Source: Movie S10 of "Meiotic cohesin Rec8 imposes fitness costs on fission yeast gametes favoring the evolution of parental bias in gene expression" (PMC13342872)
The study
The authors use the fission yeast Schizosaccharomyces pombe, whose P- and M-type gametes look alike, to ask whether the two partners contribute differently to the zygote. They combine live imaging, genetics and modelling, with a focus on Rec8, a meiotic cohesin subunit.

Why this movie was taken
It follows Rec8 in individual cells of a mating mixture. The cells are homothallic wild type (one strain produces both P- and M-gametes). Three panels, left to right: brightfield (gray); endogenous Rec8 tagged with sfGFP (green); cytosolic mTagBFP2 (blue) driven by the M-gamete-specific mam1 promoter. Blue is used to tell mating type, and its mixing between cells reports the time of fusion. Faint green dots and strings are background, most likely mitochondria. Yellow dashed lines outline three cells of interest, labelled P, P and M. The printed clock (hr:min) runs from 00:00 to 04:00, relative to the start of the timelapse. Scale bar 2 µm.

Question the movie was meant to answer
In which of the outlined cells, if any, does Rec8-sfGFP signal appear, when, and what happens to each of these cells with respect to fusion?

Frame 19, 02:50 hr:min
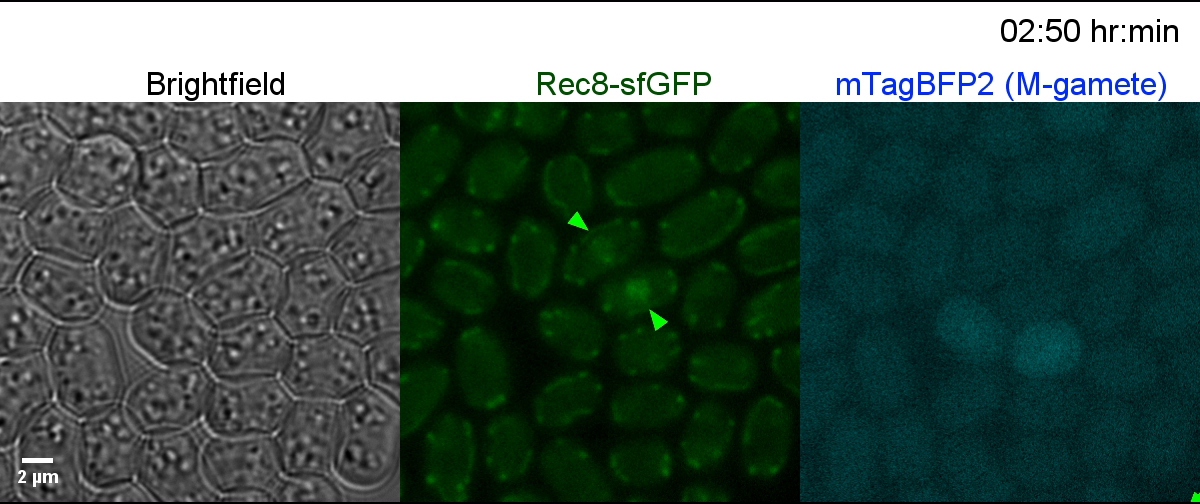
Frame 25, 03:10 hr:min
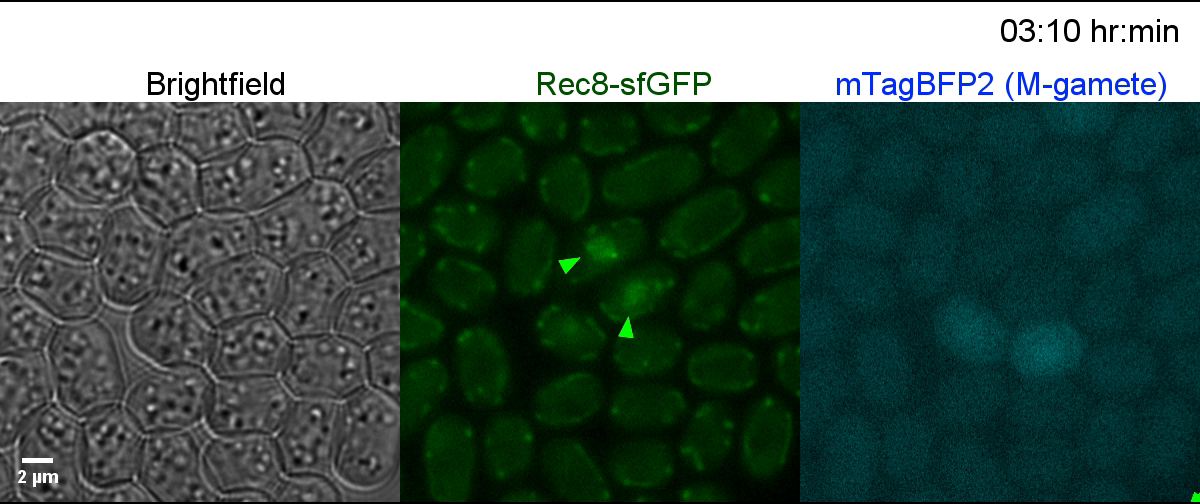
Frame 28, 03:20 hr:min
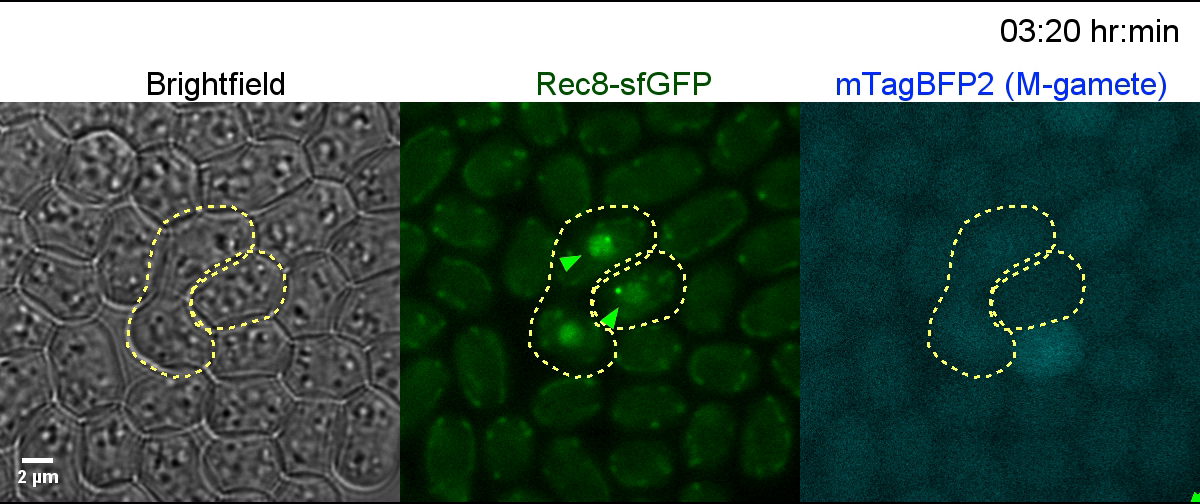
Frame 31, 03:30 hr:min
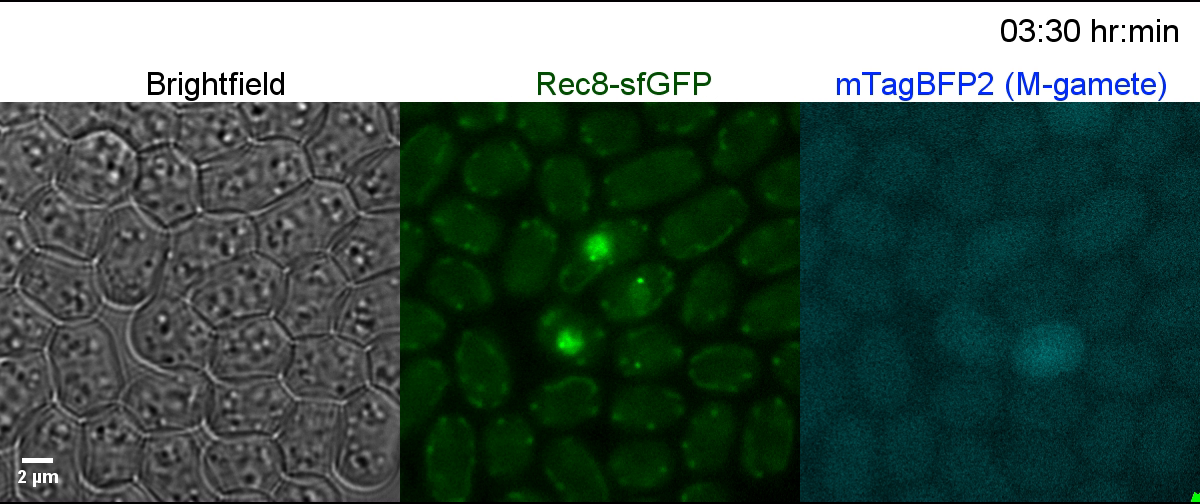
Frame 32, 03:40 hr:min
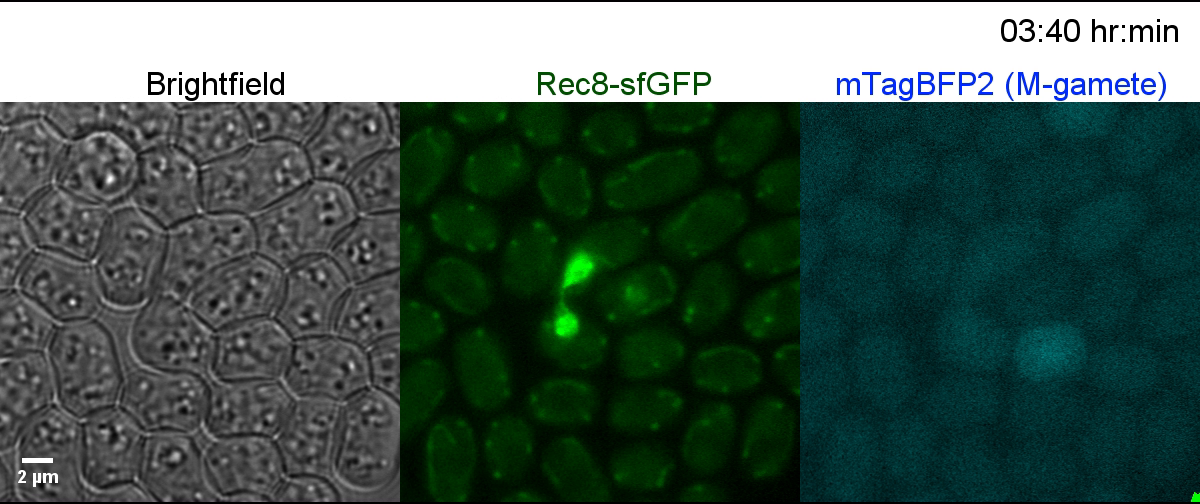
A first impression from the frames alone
Unfused P-gametes load Rec8 into the nucleus, and the unmated one holds it at a weak plateau for over an hour. Seen: nucleus-sized Rec8-sfGFP patches appear in the lower P cell (02:40-02:50) and upper P cell (02:50-03:00) without an mTagBFP2 gain. The lower P cell stays unfused and its weak patch remains at 04:00 while the neighbouring zygote brightens strongly. Known: strong meiotic induction is usually attributed to joining of P and M factors after fusion. Inference: there are two separable regimes, a low P-specific pre-fusion state and a high zygotic state. The low state may make the P parent the initial supplier of cohesin. It does not by itself escalate or commit the cell to meiosis during the movie.

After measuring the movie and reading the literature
Losing yeast mate keeps a little meiotic cohesin
When two P-type yeast cells compete for one M-type cell, both start making the meiotic protein Rec8 before fusion, and in this one case the loser stays at a low, slowly falling level for an hour while the fused pair brightens strongly; the paper already reports the early start and the unfused loser.

What could not be tested comes first: why the losing cell stops gaining Rec8, how fast Rec8 turns over, whether it is on chromatin, and whether other losers behave alike. The time course rests on one cell.

Fission yeast P and M gametes fuse, and the zygote enters meiosis. Here Rec8, a meiotic cohesin, was followed in two P cells beside one M cell. Both P cells (2 of 2) gained nuclear Rec8 before fusion. Against 14 neighbours, the lower P rose at 02:40 and levelled at 03:00; the upper P rose at 02:50. M-specific blue reached the upper P and fell in M between 03:10 and 03:20, while the lower P stayed at blue background to the end. The loser stayed 40-53 units above neighbours for an hour while the zygote saturated. Background strings, spilled light or hidden fusion do not fit.

Three measurements limit the first reader's interpretation. The M cell also shows Rec8 at 03:10, the last frame before visible mixing, so the early state is P-first, not P-only. The loser's level falls slightly in two of three window sizes, so it is not clearly a held state. And another loser, in Fig. 3A, is faint at fusion and a dot at 90 minutes. Two separate regimes are therefore not shown; one programme, interrupted by failure to fuse, is enough.

In the other movies, pre-fusion induction is clear in 2 of 3 outlined, tagged wild-type P cells; in the third the patch is first clear in the frame marked as fused. No losing P is marked there, so the low level could not be tested again.

The source paper reports the main finding itself: two P cells induce Rec8 while competing and one fails to fuse, in 6.33% of mating events, citing this movie. Unfused Rec8-positive cells are mostly P. Pheromone mutants reverse the order. The proposed return-to-growth test was done: most resume growth, but 6.7% against 0.3% arrest or lyse. Pre-fusion Rec8 phosphorylation had also been seen in bulk gametes (PMC11750111), so meiotic preparation before fusion was already known.

What is left is small. In this trio the first P to induce lost, and its Rec8 stopped rising about 20 minutes before mixing was visible. If many aligned trios showed this, the rival's fusion could not be what stops accumulation. With one cell and ten-minute sampling it is a lead only.

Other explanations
1) Mitochondrial or autofluorescent background: 3%. The patch is central and z 7-23 above 14 matched neighbours. No untagged strain was available.
2) Hidden fusion or transfer from the zygote: 3%. No blue gain, and signal starts 30-40 min before the neighbours mix.
3) Light spilling from the saturated zygote makes the plateau: 5%. The level is reached before the zygote is bright and does not rise with it.
4) Two separately regulated regimes: about 20%. For: the level stops rising in one cell. Against: slow fall rather than a held level in 2 of 3 windows, the paper's linear-rise fits in fusing gametes, n = 1.
5) Decay with no new synthesis: overlaps with the main account and is not excluded; excess falls 53 to 40, but bleaching and focus of GFP cannot be separated from turnover.
6) Strict P-specificity: contradicted by M at 03:10 and by the paper's M onset of about -15 to +15 min.

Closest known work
PMC13342872 (source; opened): same movie and same claim, plus frequency and fitness cost. Left over: only the time course of one loser.
PMC11750111 (opened, passages): Rec8 and other meiotic proteins gain phosphorylation in mating gametes before fusion, and the authors conclude that meiosis is prepared in gametes; bulk data, no P/M competition or single-cell course in the passages read.
PMC1693924 (opened by keyword; no match for rec8 or mei3) and PMC2246291 (opened by keyword; passages read do not mention rec8): background only.
PMC7815208 (abstract only): Mei3-Pat1-Mei2 acts after fertilization, the basis of the post-fusion view.

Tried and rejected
- Unmasked windows let arrowheads contaminate the neighbouring brighter M cell at 03:00-03:10 (61-62); masked, it is 50-52. It reaches 59 at 03:30 (z 4.3), with a bright dot visible there, so no nuclear Rec8 is claimed.
- Whole-field peak search found the three outlined cells but also many moving peripheral dots and arrowheads; no other inducer is claimed.
- S1A numeric trace: blue positions misplaced and arrowheads mostly unmasked; discarded in favour of images.
- 'Winner made more Rec8 before fusion': dropped, 101 vs 91 at the last unmixed frame.
- 'Repeats in 2 of 2 movies' from my first draft was narrowed to 2 of 3 outlined cells after checking blue.
- 'Flat plateau' was narrowed to flat or slowly falling after the slope test.

